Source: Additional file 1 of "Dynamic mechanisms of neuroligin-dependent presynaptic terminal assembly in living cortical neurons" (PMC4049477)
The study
The authors drop HEK293 cells expressing synaptic adhesion proteins onto cultured rat or mouse cortical neurons (about 7 to 10 days in vitro), as a stand-in for postsynaptic dendrites, and film presynaptic proteins in axons that touch them.

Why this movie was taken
It is an example of the long-term imaging of one neuron-HEK293 cell contact. The axon expresses synaptophysin-GFP (green), which labels vesicles carrying synaptic vesicle proteins. The HEK293 cell (magenta, HcRed) expresses neuroligin-1. Green overlapping magenta looks white. Single panel, live confocal imaging at 32°C. The movie joins short sequences (one frame per 10 s for 7.5 min, about 45 frames each) separated by gaps of 1 to 2.5 h, so time jumps between sequences; 450 frames would make about ten sequences. The clock, upper left, gives hours after contact, from 1 h to 17.5 h. Scale bar 10 µm.

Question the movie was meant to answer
How does the synaptophysin-GFP signal in the axon behave over minutes and hours, inside and outside the region touching the HEK293 cell?

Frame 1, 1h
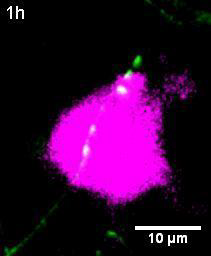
A cortical axon is meeting an artificial postsynaptic partner: a HEK293 cell displaying neuroligin-1, which binds neurexins on the axon surface. In other work, this binding is enough to recruit scaffold proteins and synaptic vesicles and build a presynaptic terminal. Synaptophysin is made in the soma and carried along axonal microtubules by kinesin motors in vesicle packets, which pause, reverse, merge and split; vesicles are also exchanged between neighbouring boutons. The experiment asks whether contact changes this traffic, by capturing passing packets, holding them longer or stabilizing clusters. HcRed shows the HEK293 cell's extent, not where neuroligin sits.

One hour after contact, the axon crosses the HEK293 cell and already carries synaptophysin-GFP in discrete clusters there: two along the middle of the crossing and a brighter one near the cell's edge, joined by faint signal. Vesicle protein is not confined to the contact, however. Strong clusters sit at and just beyond that edge, while on the far side the axon continues as a thin, dim strand with small puncta. The clusters in contact could be newly captured packets, packets in transit, or boutons that predate the HEK293 cell; a single frame cannot separate these, and overlap alone does not prove adhesion or a working terminal.

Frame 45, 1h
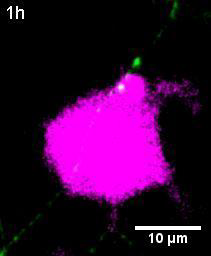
The axon's vesicle-protein traffic runs straight through the contact, while a few stable sites hold on to their cargo. Within the first minute the brighter mid-crossing synaptophysin cluster leaves toward the far edge, and a bright packet appears on the axon beyond it, roughly 15 µm away after 40 seconds. A motor-driven packet at about 0.4 µm/s would explain this. Around the middle of the sequence, a train of packets gathers just outside the near edge. Within about a minute a streak reaches past the inner cluster and packets appear deep in the contact, most simply cargo entering and crossing in the same direction. Movement is not only one way: later signal in the near half hesitates and seems to slip back, leaving faint puncta along the middle. The clusters first seen there were therefore mobile, not settled boutons.

In contrast, the cluster inside the contact near its edge and the one just outside stay put, shifting about 0.5 µm or less even as the train passes. Because one stable site lies outside the contact, neuroligin-1 is not needed for every stable cluster. The inner one ends about a third dimmer, the outer one unchanged; both could have formed before or after contact.

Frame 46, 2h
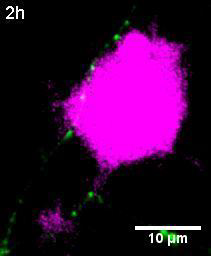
Between the two sequences, the contact itself is remodelled. The HEK293 cell changes shape and appears to have shifted several micrometres sideways relative to the neurites, beyond any reframing of the field. The axon that crossed its body now skirts one flank, so neuroligin-1 probably meets a different, perhaps shorter stretch of axon. HEK293 cells are motile, and an axon adhering to one could also be pulled along.

Synaptophysin-GFP is now spread among several small puncta: a few beside the upper flank, one just inside the cell's outline, and an elongated cluster where the axon leaves. The two bright clusters that held still for minutes can no longer be recognised with confidence. They may have split, shed vesicles or moved in the unseen gap, so stability over minutes did not clearly become stability over an hour. There is no obvious build-up of vesicle protein at the contact yet. Bright HcRed is unlikely to be hiding a large pool, since even the dim axon strand could be followed through the cell at 1 h.

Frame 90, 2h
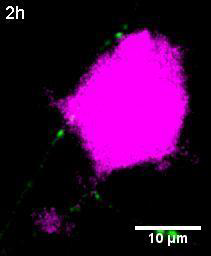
Vesicle protein keeps moving along the axon beside the HEK293 cell, and contact has not yet stopped it. The cluster where the axon leaves the cell stretches and divides into two main packets, about 1 and 3 µm farther out, which change places for a few minutes. Only dim signal remains there before a bright cluster reappears close to the edge. That spot is therefore a recurrent stopping place whose contents change, though whether new cargo arrived or old cargo reversed is unclear.

Within the contact, one synaptophysin punctum holds its position for about five minutes, varying in brightness. It then disappears as an elongated signal appears about 4 µm nearer the exit, dimmer by the end. This is probably one packet released from a pause and carried along the axon, but a replacement is possible. Another flank punctum fades early.

By contrast, the cluster beside the cell's upper tip persists throughout, probably as an anchored vesicle pool. Since it lies at the contact's border, neuroligin-1 cannot clearly be credited with holding it.

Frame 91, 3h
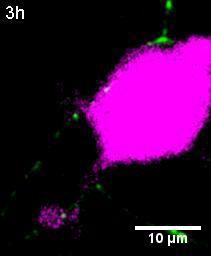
The axon and HEK293 cell appear to be moving together, which suggests real adhesion rather than chance overlap. In the unseen gap, the cell elongated and shifted several micrometres relative to the lower neurites. The axon's upper part is displaced in the same direction, while its distant lower stretch lies nearly where it was. The moving cell has probably pulled on an axon it holds, although the axon could have moved by itself.

Synaptophysin-GFP now forms a bright, flattened cluster, about 3 to 4 µm long, where the axon meets the cell's upper border, replacing the small puncta there at 2 h. Its spread along the cell surface would fit vesicle packets being captured at a neuroligin-1 contact, and it is the first candidate for local build-up. However, a bent axon or passing packets could look similar, and another bright cluster lies about 5 µm up the axon, off the cell. One small punctum overlaps the flank; whether any of these sites is stable remains untested.

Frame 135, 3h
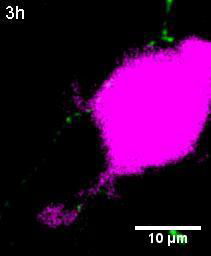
The axon delivers vesicle protein to the HEK293 cell's upper border, yet the cluster there does not keep it. About halfway through, a bright packet leaves the cluster 5 µm up the axon, off the cell, and within about a minute joins or closely approaches the flattened synaptophysin cluster at the bend. The cluster brightens briefly, then declines, and ends with roughly 40% less signal than it began. It persists as a core at one spot, but its spread at the start was mobile cargo, which weakens the case for local build-up.

The core also sends signal along short arms on both sides, one toward the flank and one the opposite way along the cell border. The axon therefore probably branches, or is crossed by another, at this point, and cargo may be shared between the routes.

Along the flank, packets brighten, shift and fade, and a short train fills the axon beyond the exit before dispersing, so this contact still lets traffic through. The punctum just outside the exit persists, drifting about 1 µm, again showing that relative stability does not require overlap with the HEK293 cell.

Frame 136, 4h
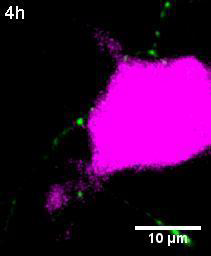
The axon's vesicle pool stays with the HEK293 cell as the cell changes shape, which strengthens the case for real adhesion. In the unseen hour the cell's upper border draws back by roughly 2 to 3 µm. The bright synaptophysin cluster at the axon's bend lies about 3 µm from its old position, again beside that border. This is probably the same pool dragged along with the axon, but a new cluster could have formed at the moved contact.

The pool is compact now, and smaller, dimmer puncta overlap the cell's border on either side of it and on the flank. Vesicle protein is thus spread over several sites, with no clear net build-up by 4 h. The brightest punctum near the exit sits just off the cell, about 2 µm closer than before, so the axon may have been pulled inward there, or a new packet may have stopped.

The HEK293 cell has also put out a new process at its upper corner, so its contact area is still being remodelled.

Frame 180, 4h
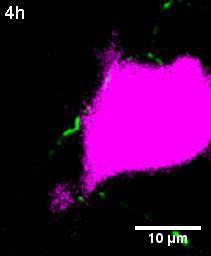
The axon gathers vesicle protein at the exit within minutes, the clearest accumulation so far. The synaptophysin punctum just off the HEK293 cell holds its place and keeps nearly the same brightness. Late on, a continuous signal several micrometres long fills the axon beside it, then shortens into a bright, kinked streak joined to the punctum. Total signal at the exit roughly doubles in about two minutes and is still high at the end. Because the punctum itself does not fade, it did not supply this cargo; packets must have come from elsewhere in the axon and slowed here, probably from the axon beyond, where the strand first appears. This is off the visible HcRed, so neuroligin-1 contact need not be the cause, and how long it lasts is unknown.

The cluster at the upper bend loses its compact shape early, splits into spots along the cell border, briefly brightens as a bar and ends dimmer. This weakens my earlier reading of it as a stable pool: the site persists better than its contents. A faint streak also appears on the flank, probably cargo in transit.

The HEK293 cell's flank spreads about 1 µm toward the exit.

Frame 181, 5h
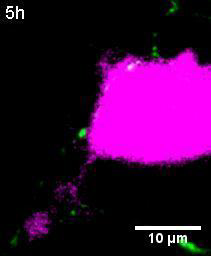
Vesicle protein is now in fewer, more compact clusters at this contact, while the HEK293 cell lets go of ground nearby. In the unseen hour the kinked streak at the exit gives way to one bright, rounded synaptophysin cluster beside the cell border. Total signal around the exit is only about half what it was, so much of the cargo gathered there probably moved on, and at most part of it coalesced into this cluster. A fresh packet or a focus difference could also contribute. The spot has again outlasted the shape of its contents.

At the upper border, a bright punctum with a smaller neighbour now lies inside the cell's outline, and small packets line the axon leading down to the border. Capture at neuroligin-1 could explain this, but so could a pause in transit or the cell's edge advancing over the axon. Clusters off the cell stay as bright, so a contact-specific build-up is still unproven.

The HEK293 cell's lower corner withdraws about 4 µm, leaving a thin HcRed strand toward two patches, probably a retraction fibre with adherent remnants. The exit cluster moves far less, so this stretch of axon was not dragged along with that corner.

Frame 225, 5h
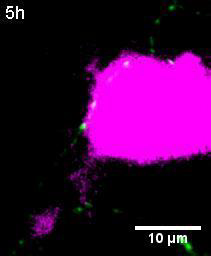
The axon now holds vesicle protein at two sites along the HEK293 cell for the whole sequence, about seven minutes, while smaller packets move between and beyond them. The synaptophysin cluster inside the upper border stays compact, shifting only about 1 µm. Midway, a fainter punctum separates from it and moves down the flank, reaching about 3.5 µm from the cluster within two minutes. The cluster is a quarter or more dimmer afterwards, so the pool has probably shed part of its vesicles. Other puncta and a short streak appear on the lower flank, so the contact still lets cargo through.

The exit cluster also persists but dims by about a third as a packet appears 2 to 4 µm farther out along the axon, then partly recovers. It probably releases and regains vesicles, which makes it an anchored pool in exchange rather than a fixed one.

The HEK293 cell's flank meanwhile spreads outward by about 1 µm and reaches this cluster. Its new overlap therefore comes mainly from the HEK293 cell moving, not from neuroligin-1 recruiting cargo there.

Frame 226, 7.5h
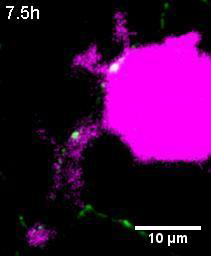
The axon's vesicle protein is now concentrated at two sites tied to the HEK293 cell, although the cell has reshaped extensively in the unseen 2.5 h. The synaptophysin cluster at the upper border is larger and brighter than at 5 h, with a short tail, and lies about 2 µm from its old position, still on the cell. This is the strongest hint yet of local build-up, and would fit capture of passing packets at a neuroligin-1 contact. A packet that has just stopped, or a focus change, could look the same.

The HEK293 cell's flank retreats by about 2 µm and its lower corner by more, leaving thin processes behind while others extend at the upper corner. The exit cluster does not follow the cell body but overlaps one of these processes, perhaps held by adhesion there. The flank between the sites carries only faint puncta.

Synaptophysin also brightens in a neurite off the cell, so the increase is not unique to contact.

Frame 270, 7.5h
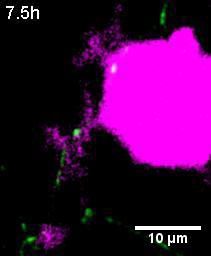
The axon's vesicle pool at the upper border proves mobile as one body while staying within the contact, as if tethered rather than fixed. The synaptophysin cluster holds there for two to three minutes, then shifts about 2.5 µm down the flank within about half a minute, leaving faint signal behind. It creeps back over the next two minutes, several times more slowly, and ends near its starting place about 40% dimmer. It can be followed without a break, compact and bright throughout, so this is one pool moving out and back rather than one packet replacing another. Opposing motors or local axon movement could cause this. The HEK293 cell's edge barely moves there, so dragging by the cell body is unlikely. The large size at the start was therefore temporary, weakening the hint of build-up in my last note.

The exit cluster stays within about 1 µm although the thin HEK293 processes around it reshape, so it is probably anchored inside the axon. Small packets appear on the flank side, and a brighter one lies beyond the exit before stretching into a streak: traffic continues around both sites and in off-cell neurites.

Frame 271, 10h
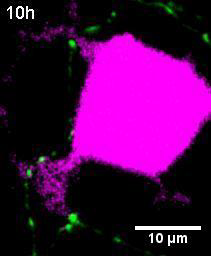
The HEK293 cell has spread and reshaped over the unseen 2.5 h, and vesicle protein in the axon beside it is spread over more sites rather than gathered in one large terminal. The cell's flank advances by several micrometres, and a broad thin sheet replaces the fine processes near the exit. The axon can be traced as faint signal and small puncta just outside the flank, so it probably still touches the cell along part of this length.

A compact synaptophysin cluster sits beside a thin HEK293 process at the upper corner, and two smaller ones lie on or beside the sheet near the exit, about 18 and 21 µm from it. If the upper cluster and either of these are the old sites, their spacing has grown from about 11 µm, as if the adherent cell had stretched or displaced the axon; new clusters are equally possible.

The bright cluster within the cell's outline at 7.5 h is gone from there, while off-cell clusters are brighter. Lasting, contact-specific build-up therefore remains unsupported.

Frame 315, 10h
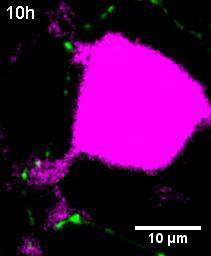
The axon now keeps its main vesicle pools in place while smaller cargo passes: the synaptophysin clusters at the HEK293 cell's upper corner and beside the sheet near the exit all last the whole sequence. All three end less than 1 µm from where they began, displaced in the same direction, away from the cell body, so the axon was probably displaced with its pools anchored inside it. Along the flank, a small punctum creeps toward the exit. It can be followed for about 2 µm over three to four minutes; after a dim spell, probably the same one continues, covering about 5 µm in all. That is far slower than motor-driven runs, so it probably moves by many short steps and pauses. A streak also briefly fills the axon beyond the exit, so transport continues.

The HEK293 cell meanwhile reworks its thin sheet, probably by actin-driven protrusion and retraction. The sheet splits into arms within about a minute, and one reaches an off-cell cluster pair at its tip. The brighter cluster was already there, so recruitment did not create this overlap. A few minutes later its smaller neighbour stretches into a streak joined to it. Passing cargo could explain this as well as a response to neuroligin-1.

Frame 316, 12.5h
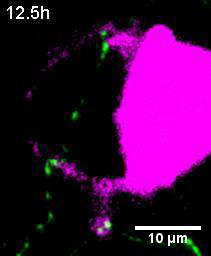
The HEK293 cell has pulled its body away from the axon but still reaches it through processes, and vesicle protein sits where those processes end. Allowing for the reframed field, the flank retreats a few micrometres over the unseen 2.5 h, leaving faint HcRed remnants. A punctum in the middle of the axon now lies about 7 µm from the flank, in line with the upper and lower synaptophysin clusters. The axon has probably straightened between two adhesive points, losing any flank contact it had.

Those clusters remain roughly 20 µm apart, which suggests persistent sites even though their shapes changed: the upper is elongated beside its process, the lower curved and partly overlapping another. The off-cell pair is now two smaller puncta inside a rounded HcRed knob.

Neuroligin-1 adhesion could hold axon and vesicles at these tips, but replacement clusters are possible. Puncta beyond the exit and a bright off-cell streak show vesicle protein is still not confined to contact.

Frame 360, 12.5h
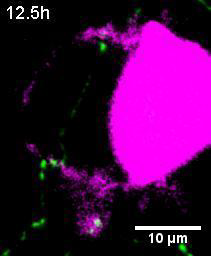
The axon passes vesicle protein from one HEK293-linked site toward the other, the clearest directed transfer so far. In the first minute and a half the upper synaptophysin cluster loses its tail and about half its regional signal, while packets line the axon below it. The mid-axon signal gathers into one bright packet that moves down in steps and joins the lower group after about 90 seconds. The lower group then brightens by roughly half and stays bright for three to four minutes. This fits cargo shed at one site and retained at the next, although some packets could come from farther up. Fainter puncta later take the same route.

The capture is not permanent. As the lower group fades, it becomes continuous with a streak several micrometres beyond it, then breaks into smaller puncta near its starting brightness, with cargo left farther out. Export is therefore likely. The upper cluster meanwhile partly recovers as a compact spot in nearly the same place. Lower retention is compatible with adhesion at the HEK293 tip, but an intrinsic stopping place would act alike.

The off-cell puncta shift about 1.5 µm with the HcRed knob, partly field drift, as the sheet around it broadens. This co-movement suggests adhesion, but does not show recruitment.

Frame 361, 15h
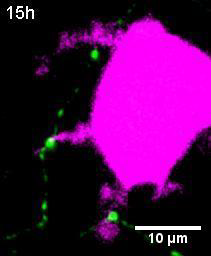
The axon's vesicle protein is now compacted into round clusters beside the HEK293 cell's outgrowths, the clearest sign yet of consolidation at contacts. In the unseen 2.5 h, the lower group of synaptophysin puncta gives way to one bright cluster at the tip of a HEK293 process. Total signal in this stretch is only slightly higher than before, so existing packets probably coalesced there more than new protein was added, although a replacement cluster or a pause in exchange could look the same.

The two main sites come closer, from about 20 to 15 µm. Meanwhile the HEK293 cell's flank spreads outward, its lower sheet withdraws, and the process reaching the axon now arises from mid-flank. Adhesion at its tip could have pulled the axon inward, though reframing of the field hides which site moved.

The off-cell puncta become one rounded, brighter cluster on a thin neurite at the edge of the HcRed knob. Neuroligin-1 capture would fit, but cargo was there before the contact. Smaller puncta still mark the axon between and beyond the sites, so vesicle protein is not confined to contact.

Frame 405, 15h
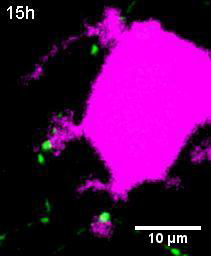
The axon's vesicle pools now behave as settled, anchored sites: all three compact synaptophysin clusters last the whole sequence, supporting the consolidation suggested in my last note over a mere pause in transport. The upper and lower clusters each end less than 1 µm from where they began. The off-cell one moves about 1.5 µm in the same direction as its HcRed knob, even as the nearby HEK293 process swings away, so that cluster and knob are probably adhering to each other.

Smaller cargo still travels around these sites. On the axon beyond the lower cluster, one packet moves about 5 µm toward it in roughly three minutes before fading, so this stretch carries cargo inward; a streak later appears farther out. A neighbour about 2 µm beyond the cluster ends brighter. Outside supply could explain that, while the cluster itself shows no obvious loss. Between the two main sites, puncta shift back and forth by a few micrometres.

The HEK293 process beside the lower cluster thins, then broadens late into a ragged sheet, probably by actin-driven protrusion. It covers puncta already in the axon, so that new overlap is not recruitment. The cluster's stability through this remodelling fits internal anchoring, perhaps with neuroligin-1 adhesion.

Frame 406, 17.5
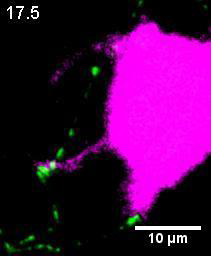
The HEK293 cell pulls its body back by about 4 µm but stays tethered to the axon, which keeps vesicle protein where that tether ends. Its mid-flank process roughly doubles to about 11 µm and thins, as if an adhesive tip held while the body withdrew. Allowing for probable reframing, the upper and lower synaptophysin sites keep nearly the same spacing, about 16 to 17 µm.

The upper cluster stays compact although it now lies about 3 µm from visible HcRed, which favours anchoring inside the axon over continuous contact. The lower round cluster has become a broader, irregular group partly overlapping the process tip, with two puncta just above it. Arriving packets or dispersal of the old cluster could explain this, so the consolidation at 15 h was probably not final.

The off-cell knob is gone, and a bright elongated cluster sits at the tip of the HEK293 cell's lower tail. The cell may have drawn knob and neurite inward, but this could be a different cluster.

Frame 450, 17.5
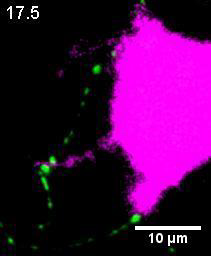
The axon keeps its vesicle pools in place while the HEK293 cell's tether to the lower one thins to the limit of detection. Gaps in HcRed open along the process from about two minutes in, close again, and are present through the last minute or so, ending about 2 µm wide near its base. Because earlier gaps refilled, the last one may also bridge a thread too thin to see, and rupture is not shown. The tip stays on the lower synaptophysin site, which shifts only about 0.5 µm, as does the upper cluster. Steady pull from the cell is thus probably not what holds these pools.

The upper cluster is not clearly free of the cell either: a small punctum about 3 µm away, at the HEK293 border, brightens early and persists, so the axon probably still meets the cell there.

The lower group sheds its irregular shape within two to three minutes, leaving two compact spots. Cargo between the sites moves both ways: one punctum travels about 3.5 µm toward the upper cluster, then signal returns toward the lower. Another halts a few micrometres short of the upper cluster and stays.

The cluster at the cell's tail persists and rounds up, and a beaded strand leading from it shows that it lies on a neurite. Over 17 hours, sites outlast their contents, both inside and outside contact.

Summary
The axon carries synaptophysin in vesicle packets that travel, pause and join or leave anchored pools. In other work, newly made transport packets run on microtubules, whereas recycling vesicles shared between boutons can move on actin (PMC7578807); this movie does not separate them. Neuroligin-1 on the HEK293 cell may bind axonal neurexins and favour retention.

At 1 h, packets crossed the contact within about a minute, while clusters inside and just outside its edge stayed. From 2 to 5 h the HEK293 cell reshaped and shifted, apparently pulling the axon to its flank. Vesicle protein kept returning to the upper border and the axon's exit, although clusters there split and re-formed. At 4 h signal at the exit doubled in about two minutes, but it was about half that an hour later. At 7.5 h a large upper cluster moved about 2.5 µm as one body and crept back, dimmer.

By 10 h the main clusters lasted whole sequences. At 12.5 h the upper site lost cargo as a packet moved down and joined the lower site, which brightened by about half for a few minutes and then passed signal on. At 15 h the clusters were round and stable. At 17.5 h the two main clusters held as the connecting process thinned and showed intermittent gaps, while small puncta moved both ways.

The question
The movie answers partly. Over minutes, synaptophysin-GFP is a mixture of mobile packets and stable clusters both inside and outside contact (1 h, 3 h, 12.5 h). Accumulation can be rapid but did not last (4 h, 12.5 h). Over hours, clusters near the HEK293 cell seem to become more compact and persistent than at 2 to 5 h, most clearly at 10 h, 15 h and 17.5 h. However, the 1 h clusters were already about as bright and as still as the late ones, and clusters off the cell also persist or brighten, so contact-specific accumulation is not shown. In the companion movie of a natural axon-dendrite contact, main clusters occupy recognisable places over nine hours; here the remodelled HEK293 contact makes identity uncertain across gaps. The HEK293 cell also moves over existing cargo, and bright clusters near the display limit could hide further gain. One contact without a neuroligin-free control cannot establish cause.

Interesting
1. Vesicle sites outlast their contents: the exit cluster loses and regains packets at 2 h and 5 h, and the lower site takes up and passes on cargo at 12.5 h. A local scaffold may hold exchanging vesicles. Hippocampal boutons share a mobile pool turning over at about 4% per minute (PMC2908741), and synaptic vesicle protein packets pause repeatedly at preferred axonal sites before synapses form (PMC3103415). Confidence is moderate within sequences, low across gaps. Photoactivatable synaptophysin with labelled bassoon, filmed continuously, would test this.

2. HEK293 processes end at clusters while the body withdraws (12.5 h, 15 h, 17.5 h). Boutons may be neurexin-rich, especially adhesive points, and the HEK293 cell's pull could displace the axon. Confidence is low to moderate, since chance overlap is possible. Imaging the axon membrane and neurexin, with neurexin-binding-deficient neuroligin-1 as control, would test this.

3. Clusters survive reduced contact: at 17.5 h the upper one starts about 3 µm from visible HcRed, and the lower one holds as its tether thins. Anchoring may become independent of the partner. Confidence is moderate for persistence, low for independence, because the tether's gaps earlier refilled and a small punctum at the cell border suggests the axon still touches the cell near the upper cluster. Severing labelled processes by laser, then tracking vesicle retention and release for hours, would test this.

